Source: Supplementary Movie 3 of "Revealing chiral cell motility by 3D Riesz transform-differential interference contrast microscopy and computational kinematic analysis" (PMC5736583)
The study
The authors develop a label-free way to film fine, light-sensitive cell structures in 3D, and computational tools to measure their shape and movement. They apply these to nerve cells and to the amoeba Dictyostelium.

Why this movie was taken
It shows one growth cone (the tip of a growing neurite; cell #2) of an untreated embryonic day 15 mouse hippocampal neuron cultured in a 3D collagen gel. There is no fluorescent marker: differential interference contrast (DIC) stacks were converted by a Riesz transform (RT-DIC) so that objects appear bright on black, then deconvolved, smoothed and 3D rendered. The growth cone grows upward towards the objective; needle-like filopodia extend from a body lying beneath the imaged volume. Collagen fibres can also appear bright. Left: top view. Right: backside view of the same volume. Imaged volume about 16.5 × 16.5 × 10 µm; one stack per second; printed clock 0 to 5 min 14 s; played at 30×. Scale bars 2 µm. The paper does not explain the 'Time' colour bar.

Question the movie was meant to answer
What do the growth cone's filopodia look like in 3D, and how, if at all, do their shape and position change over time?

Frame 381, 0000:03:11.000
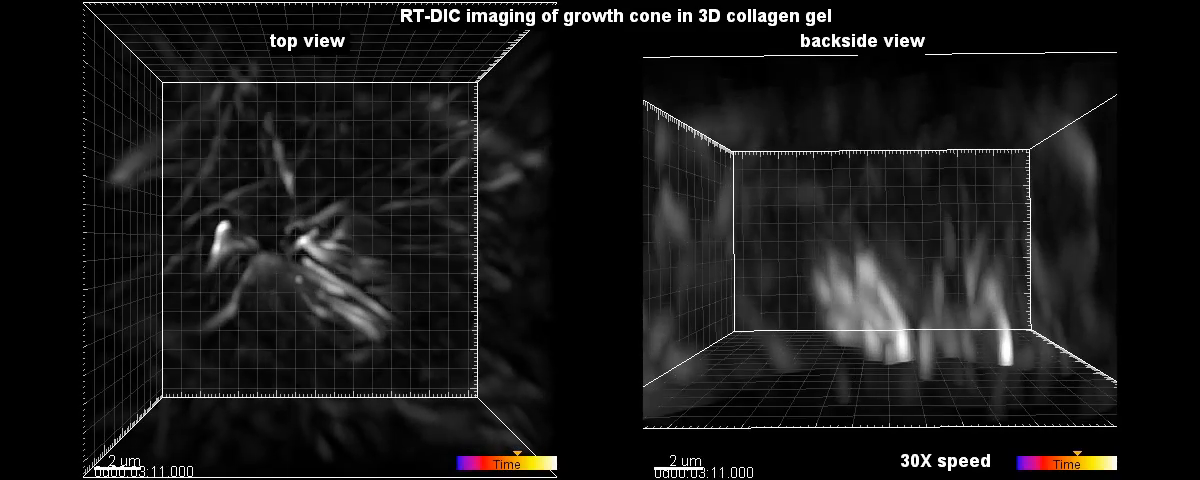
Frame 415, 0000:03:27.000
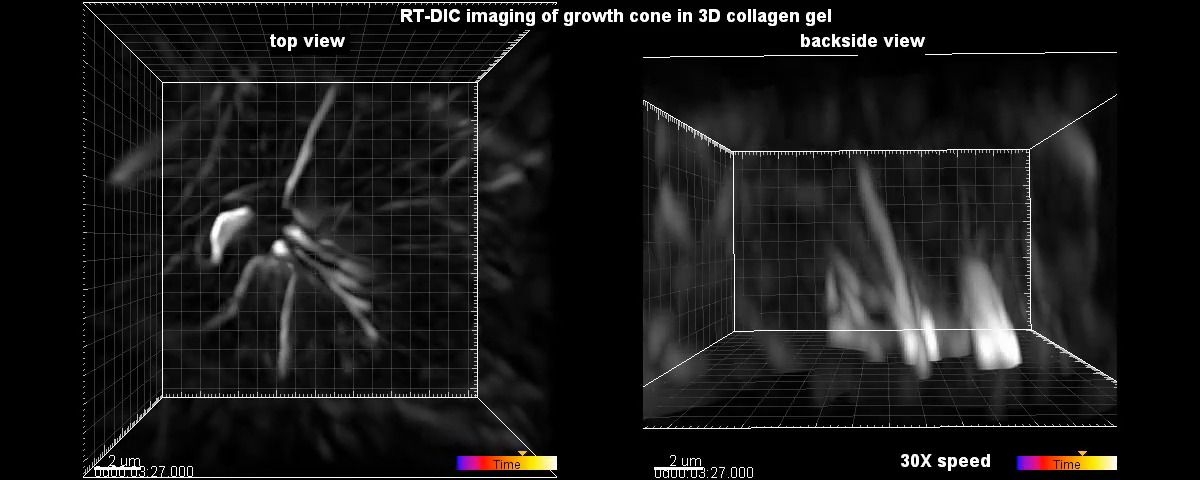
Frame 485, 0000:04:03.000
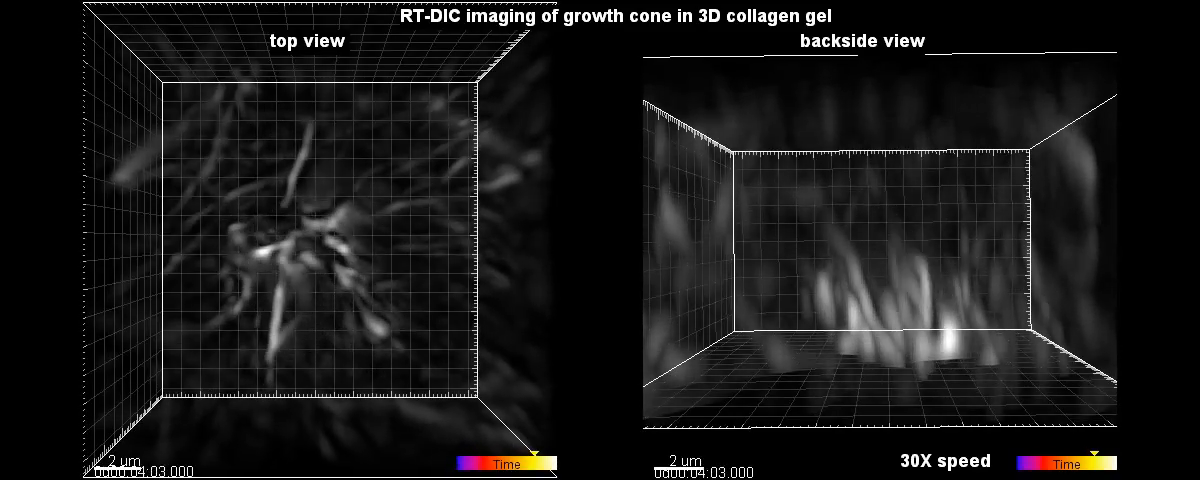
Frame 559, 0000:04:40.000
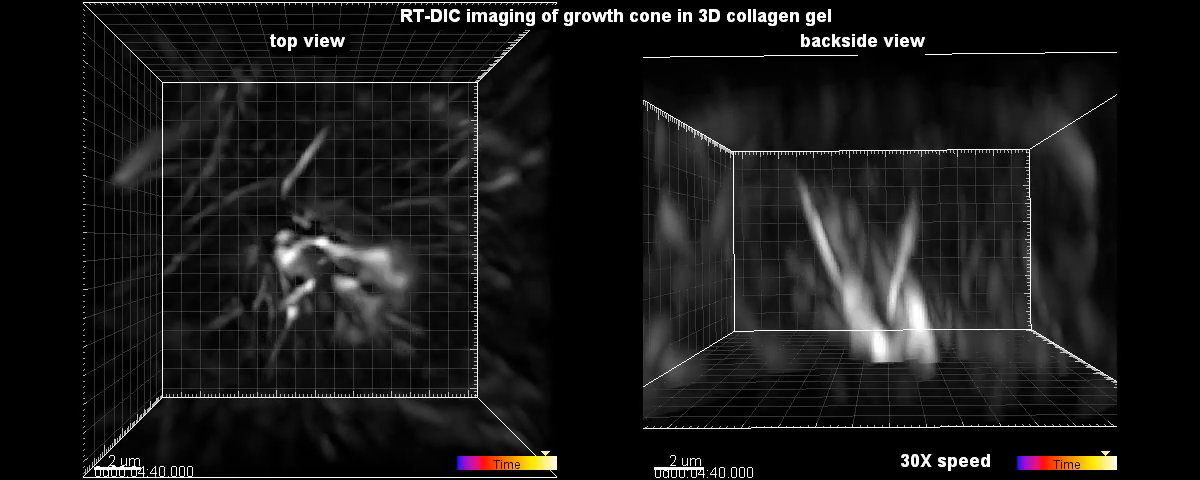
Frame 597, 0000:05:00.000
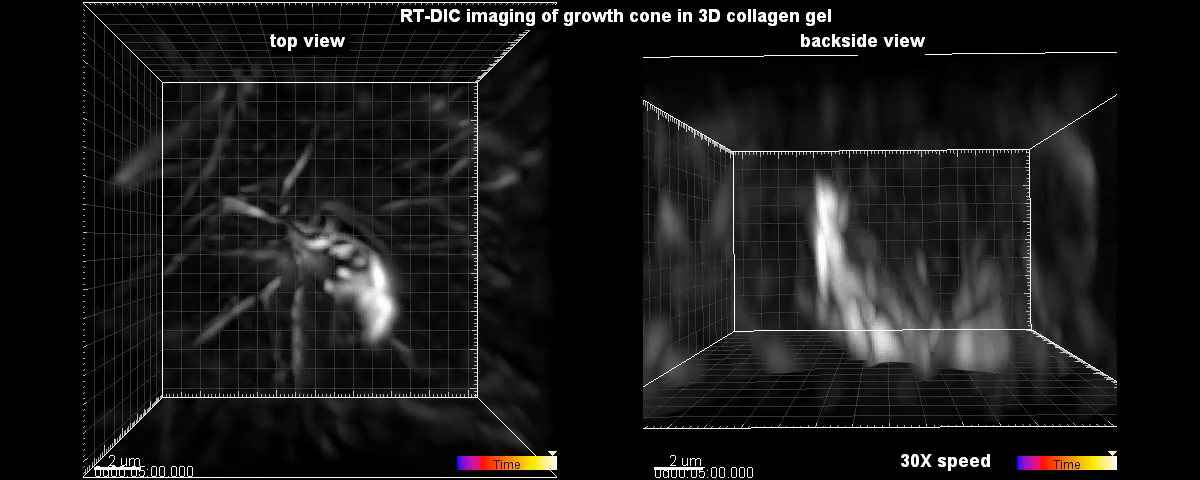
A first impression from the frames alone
One filopodium flips repeatedly between two preferred directions, as if bistable. Frames: the thin remnant lies along one direction at about 189-197 s. It is turned by about 25-30° at 206-207 s, having switched in about 2 s according to the notes. It turns back and fades by about 225 s, then takes up nearly the same second line again by 241 s and stays close to it. Established: filopodia can twist, turn at the base and bend at a cofilin-rich base. Inference: a return to the same two lines, with one fast and one slower switch, looks more like a snap between two held states than free circling or random swinging. The holds could be a twisted or buckled core, two root positions, or a collagen fibre acting as a stop. The background does not predict two preferred angles.

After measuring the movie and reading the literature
A nerve-tip filopodium swings back onto a strand
One thin finger on one growing nerve tip was followed through two swings of about 30 degrees, one taking at most two seconds, and both ended close to a line where a faint stationary strand, perhaps a collagen fibre, already lay, so a built-in two-position switch is not needed.

Three things cannot be tested from these files: whether the filopodium touches the strand in depth, whether the strand is collagen, and whether an adhesion let go. What follows concerns one filopodium in one cell.

Growth-cone filopodia are known to sweep, twist and bend. The first reader saw one flip between two directions and proposed a mechanical two-state device.

The motion is real, with limits. In the top view the shaft lay at 100-110° at 180-202 s and at 76-80° from 204 s. One intermediate volume shows the inner part turned and the outer part still leaning the old way, in both views. That indicates one shaft, although the one-second scan and time smoothing may distort the bent shape. From 222 s it tilted back, was lost for about eight seconds, reappeared faintly at 106-109°, and swept smoothly to 77° by 242 s, where it stayed within 70-77°. The histogram has two peaks and beats a simple noise model, but the long left hold happened once.

A faint stationary strand lies near the right-hand line in five of five time windows when the shaft is elsewhere. Both followed swings ended within about 0.25 µm of it in projection. Only 75 of 2421 random points elsewhere in the gel had such a strong strand in that direction, though the direction was chosen after the strand was seen. In raw DIC, fibres marked as collagen meet the shaft at its kink, and a strand on the same line appears in planes just above the shaft. At that time the shaft was itself on the right, so this may be its own tip.

Results that go against a gel explanation: no strand of similar strength lies on the left line, so the gel could account for one direction at most; and the match is loose, with the strand at 73-75°, the shaft at 77° and later 68°. Plain sweeping with chance pauses therefore stays a serious rival.

An internal snap is disfavoured: the second swing is slow and continuous, angles drift within holds, and the left state is not held again.

The passages and figures examined report population rotation and retraction, not this event. Movies 4-6 show it but are the same recording. The nearest paper opened, PMC8960877, already describes filopodia sweeping and buckling in collagen; base bending and alignment to fibres are also known. What remains is one example of a fast swing ending near a strand. A fair test would compare rest angles of many filopodia with labelled fibres in the raw volumes.

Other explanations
Ordinary sweeping or base bending with chance pauses: about 35%. FOR: published in filopodia; slow swing passes every angle; left hold has no strand. AGAINST: both swings end near the strand, 3.1% by chance.
Internal two-state snap (twisted or buckled core): about 7%. FOR: one change within 2 s, two histogram peaks. AGAINST: slow second swing, one long left hold only, drift within holds.
Two filopodia alternating in contrast: about 5% for the two followed swings, where one shaft is seen between the lines (frame 407; frames 471-485); about 40% for the earlier change at 349-361. Identity across the faint 8 s gap (frames 449-465) is assumed.
Imaging artefact: about 3%. FOR: time smoothing, 1 s scan, shear-dependent contrast. AGAINST: movement is seen in top and backside views while neighbours stay put. The bent shape alone could be a scan effect.

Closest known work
NEAREST, opened in part: PMC8960877. Filopodia, some in collagen I, sweep, rotate and buckle by twist in the actin shaft; mean tip rotation 0.11 deg/s in collagen, 0.37 on glass. Same: 3D sweeping in collagen. Differs: other cell types, averaged rates well below the roughly 14 deg/s of the fast swing, no return to a line in the passages read.
PMC9068697 (opened in part): hippocampal growth-cone filopodia bend at a cofilin-rich transition; 'searching' ones move sideways with kinks and waves. Differs: no preferred angles in passages read.
PMC5662575 (opened in part): individual protrusions follow local fibre orientation. Differs: HT-1080 cells on synthetic fibres, non-filopodial protrusions.
PMC12056559 (opened in part): simulated pinned filaments reverse direction. Differs: simulation.
PMC10497540, PMC4593642: abstracts only; protrusions coiling round fibres, and a model of filopodia in a fibre network.
LEFT AS NEW: only this single example of a fast swing ending near a stationary strand.

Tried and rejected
Frame-difference check for splices: nothing at the flip. Shear contrast as sole cause of brightening: median signal 40 at 106-112°, 58 at 98-106°, 39 at 66-74°, not the predicted steady rise. Static strand on the left line: two weak fits (19 and 31 points, 3 px scatter) against about 50 points and about 1 px on the right; in pooled frames a minor peak at 103°, height 2.8 against 7.1 at 74°, which may include residual filopodium signal. Depth test in the raw z-scan: inconclusive. Search for a second two-position filopodium on the opposite side of the hub: none clear, crowded. Literature searches for switching or snapping filopodia: no match.

